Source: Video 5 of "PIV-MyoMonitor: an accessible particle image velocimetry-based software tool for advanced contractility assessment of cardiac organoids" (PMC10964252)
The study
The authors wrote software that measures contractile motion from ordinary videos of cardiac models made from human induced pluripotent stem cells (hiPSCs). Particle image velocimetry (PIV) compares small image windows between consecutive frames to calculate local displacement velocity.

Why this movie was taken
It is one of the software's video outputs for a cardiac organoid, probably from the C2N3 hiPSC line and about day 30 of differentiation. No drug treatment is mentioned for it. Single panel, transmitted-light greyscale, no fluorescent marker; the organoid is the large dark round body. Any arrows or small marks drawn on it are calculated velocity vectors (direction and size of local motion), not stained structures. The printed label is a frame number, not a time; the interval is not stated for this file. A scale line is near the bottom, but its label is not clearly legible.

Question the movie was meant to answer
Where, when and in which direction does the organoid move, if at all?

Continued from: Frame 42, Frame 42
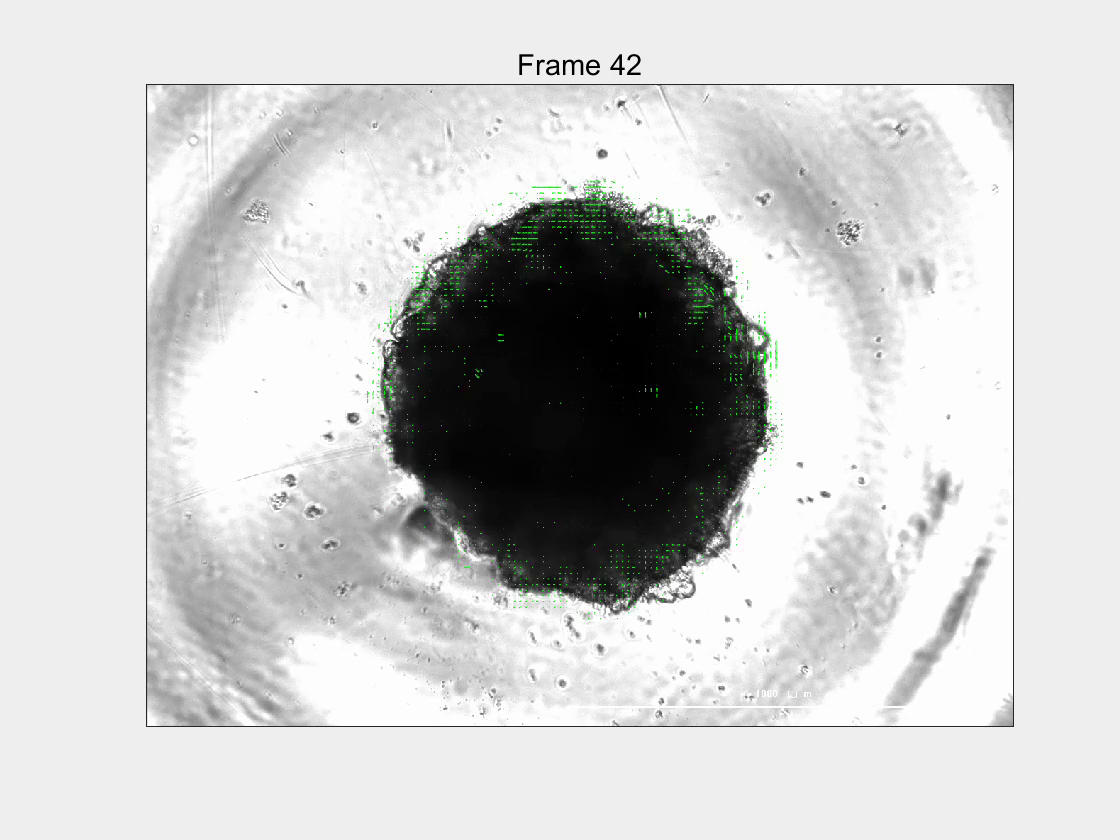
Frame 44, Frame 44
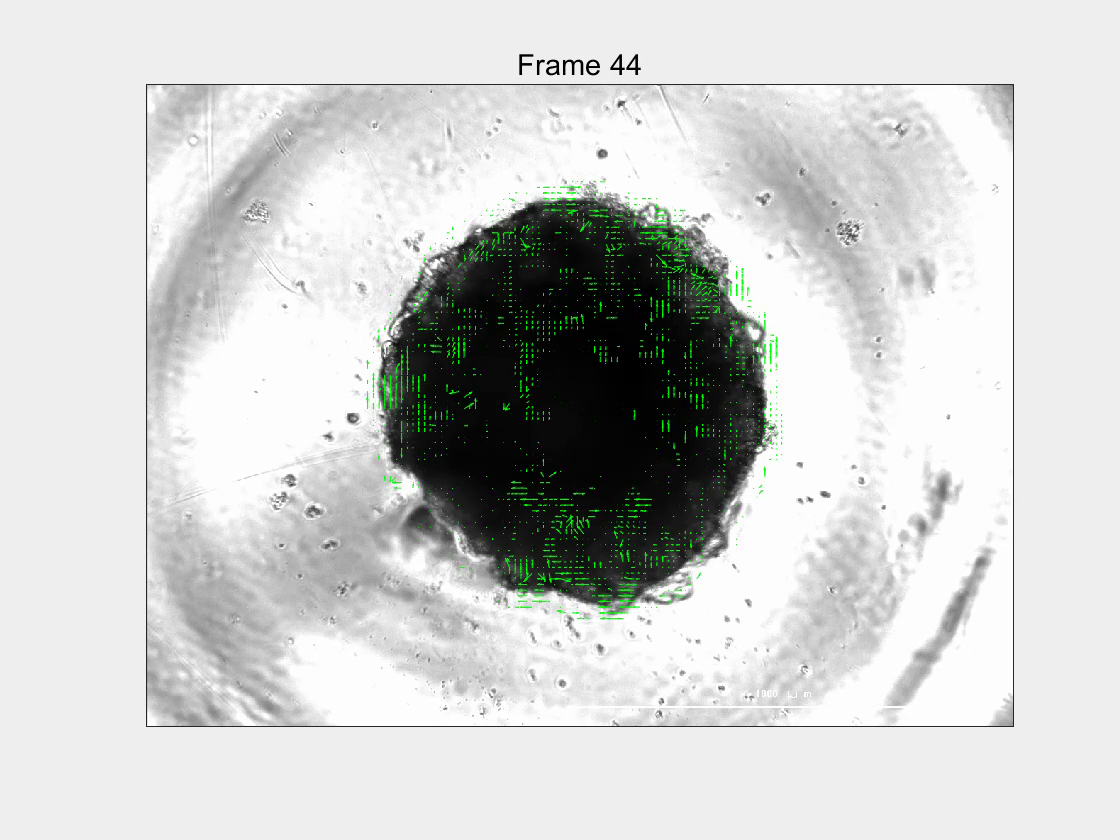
The organoid makes its fifth contraction, again leading with its upper tissue. By frame 43 the upper rim has moved left by about 1% of the diameter and the right flank's vesicle left and up by nearly 2%, most of the displacement seen in the first three beats. The lower right tissue has moved left only about half as far as it did then. The debris stays fixed. This frame probably samples the contraction slightly earlier, with lower tissue still to follow, from later excitation, slower muscle or uneven stiffness.

Frame 44 shows the same tissue positions, so a repeated video frame is more likely than a hold at peak force, and the absence of vectors at frame 43 says nothing about whether movement continued.

Strong vectors at frame 44, vertical at both flanks and sideways at top and bottom, forecast a large movement next; if this beat follows the others, it should be the swing to the raised position. Many core vectors share these directions, but others are patchy and divergent, so deep motion remains uncertain.

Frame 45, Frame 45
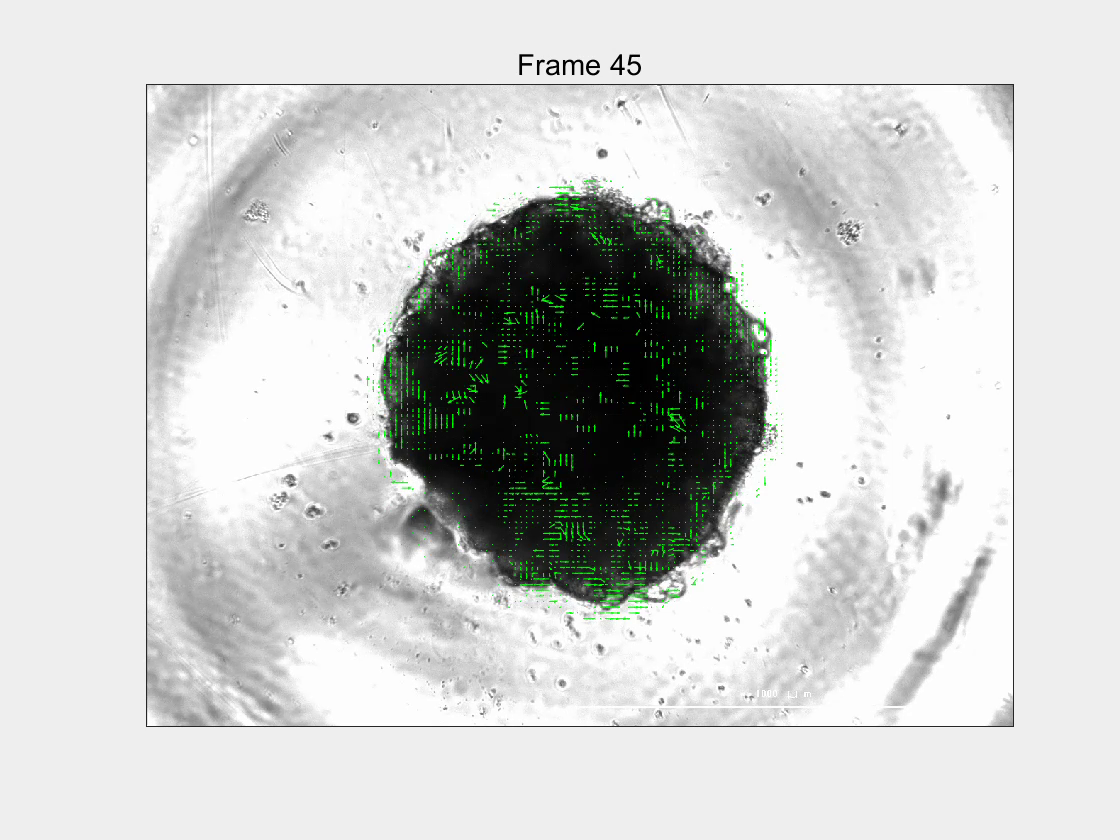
The organoid swings to its raised position in the fifth beat; it has not begun a simple return. The upper rim rises by about 1% of the diameter while moving back right, the left flank rises, and the right flank's vesicle moves outward but stays high. The lower right protrusions move further left, reaching about 1.5% of the diameter from rest, while the debris stays fixed. So lower tissue was still being displaced after the upper tissue had begun to reverse its leftward shift, which supports the idea that the two peak in sequence. Spreading excitation, slower muscle below or rolling of a loosely held ball could each produce that order.

Unlike in earlier beats, vectors remain strong around the rim just after this swing, vertical along the left flank and sideways along the bottom, so the return should follow at once without a still step.

Patchy, divergent vectors now fill the previously empty centre, nine frames after frame 36 as predicted. This supports the coding artefact, though the lower core's sideways vectors could include real bulk motion.

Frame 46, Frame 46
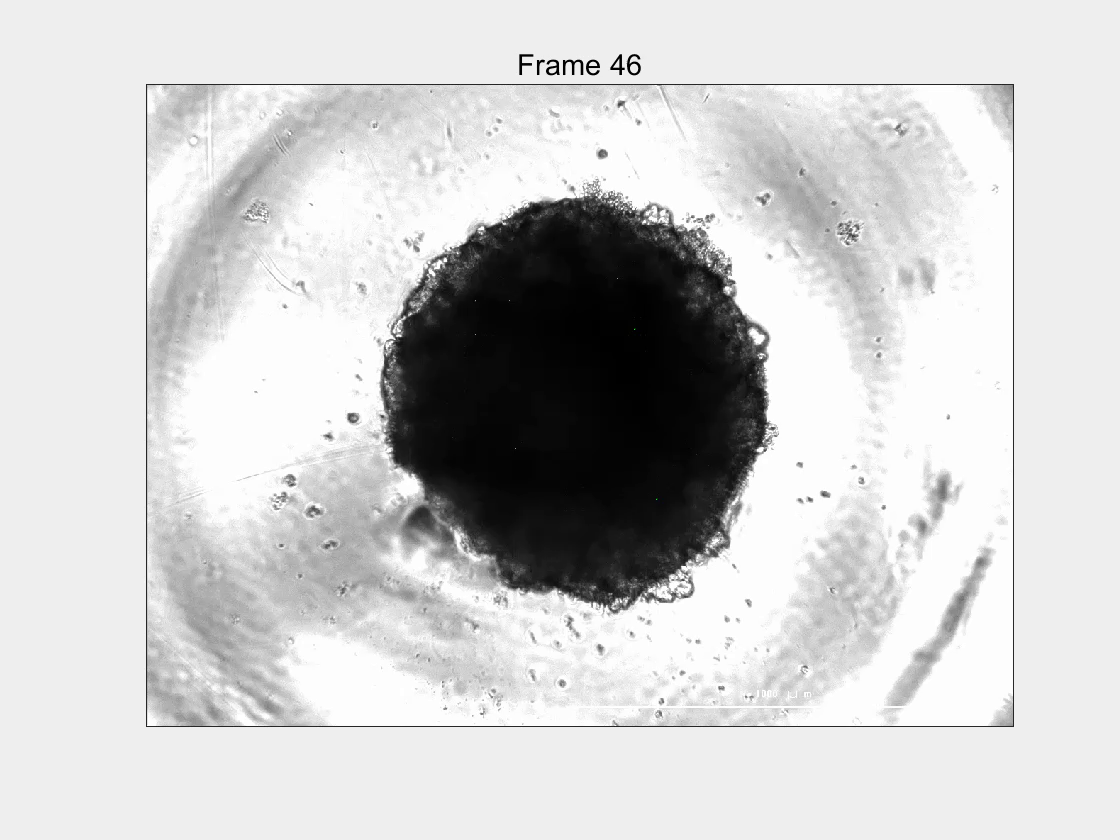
The organoid returns from its raised position almost to rest, completing the main part of its fifth relaxation. The upper rim and both flanks drop by about 1% of the diameter and the lower right protrusions move clearly right, all within one frame, while the debris stays fixed. Frame 45's vectors therefore mapped a return of the whole rim. Upper and lower tissue again come back together, so any lag of the lower tissue belongs to the outward phase and not to a slower relaxation. An offset of roughly 0.2% of the diameter remains.

Here the raised position and the return occupy successive frames, without the still frame that separated them in the first three beats. That favours one continuous movement, interrupted earlier by a repeated video frame. Almost no vectors persist now, so the tissue should show the same shape in frame 47.

The core vectors vanish together, and most had no matching rim motion, so the nine-frame coding artefact remains their likeliest source. This beat therefore says little about deep contraction.

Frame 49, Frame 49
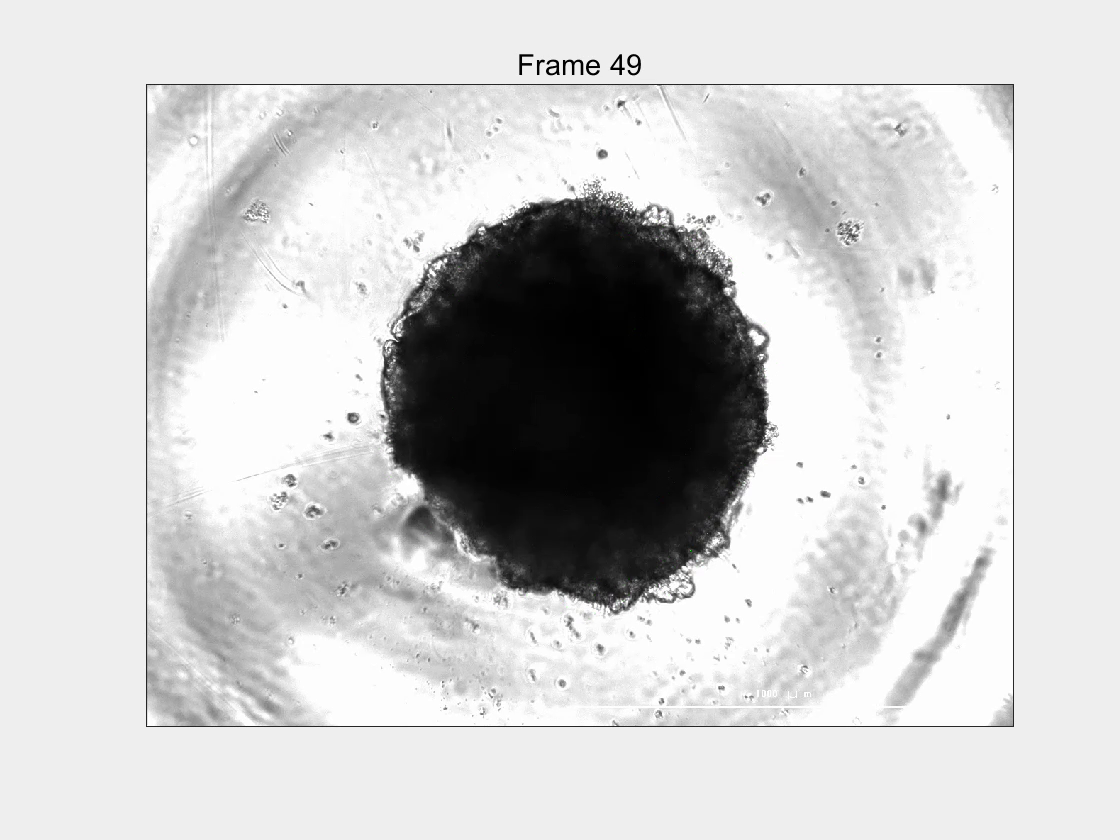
The organoid is settling into diastole, with no new contraction. Its shape is unchanged between frames 46 and 47, then the rim sinks back very slightly into frame 48, by about 0.1% of the diameter, and is practically at its resting position by frame 49.

Short, point-like vectors at frame 47 along the upper rim, right shoulder, right flank and bottom mark this last creep. They thin at frame 48 and are nearly gone by frame 49. The small, fading return would fit viscous matrix and non-muscle cells completing their recovery, with crossbridge force probably low, though a final slow fall in muscle force would look the same.

An aborted or extra beat is unlikely, since this movement runs toward rest, whereas real onsets carried the rim away from it. Pacemaker-like cells are probably drifting toward threshold now; at nine to ten frames per beat, the next onset should come near frame 51 or 52.

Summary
The organoid beats as a coupled contractile tissue, five times in 49 frames. Strong onset vectors appear at frames 3, 13, 23, 33 and 42. Each beat follows a similar loop: the rim is carried left, swings to a raised position slightly above rest, then drops back to its starting shape. Beats 1 to 3 show these stages in frames 4, 5–6 and 7, and again ten and twenty frames later. Frame 34 catches beat 4 between the first two stages; beat 5 shows them at 43–44, 45 and 46. Rim displacement is about 1 to 2% of the diameter and the outline's area barely changes. The still steps inside the beats (5–6, 15–16, 25–26, 34–35, 43–44) are probably repeated video frames, because tissue positions match almost exactly and similar repeats occur during rest. The organoid then rests, still at frame 49.

Pacemaker-like cells probably set the rhythm. In cardiac muscle generally, action potentials spread through gap junctions, calcium triggers sarcomere shortening, and calcium removal lets elastic tissue recoil. The movie shows only the mechanical result, not calcium, voltage or cell types. Recurring rim displacement suggests that the same muscle layout and constraints shape every beat.

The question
Largely answered for the rim. The organoid clearly moves, and surrounding debris stays fixed. First the upper rim and left edge move left, the right flank left and up, and the lower right left. Then the upper rim and left flank rise and move right while the lower right stays left. Finally the whole rim drops and the lower right moves right, leaving a small tail. The vectors map the next step and their arrowheads are mostly too small to read; on the left flank they run vertically even when its edge moves mainly left, so direction comes from the protrusions. The opaque core remains unresolved: its bursts at frames 9, 18, 27, 36 and 45 are each followed by a small brightness change across the still background, so they are probably coding artefacts. No frame interval means no beat rate.

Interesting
First, the rim travels around a loop and does not retrace its path, with hardly any change in area. The organoid may rock or roll as off-centre muscle contracts, or regions may peak in sequence. Confidence in the loop is high, in its cause low. Imaging from the side, and embedding in soft gel, would separate displacement from true shortening.

Second, upper tissue seems to lead on the way out: the upper right flank moves first at frame 33, and the lower right moves further left from 43 to 45 after the upper rim has begun to reverse. The return looks nearly simultaneous. Confidence is moderate for the order, low for spreading excitation as its cause. Faster timestamped video with voltage or calcium imaging would test it.

Third, repeated frames can split one beat's velocity into separate peaks. The companion velocity trace of this organoid (Video 7) merges beat 5's upward swing and its return in one peak, so assigning peaks to contraction and relaxation needs care here. Unrepeated frames would settle it.

Fourth, rest occupies more than half of each cycle, and intervals of ten, ten, ten and nine frames fit steady pacing slightly faster than once per ten frames. Confidence is moderate for regularity and low for any change in rate. Longer recordings with voltage imaging could locate the pacemaker; ivabradine would test whether funny current contributes.

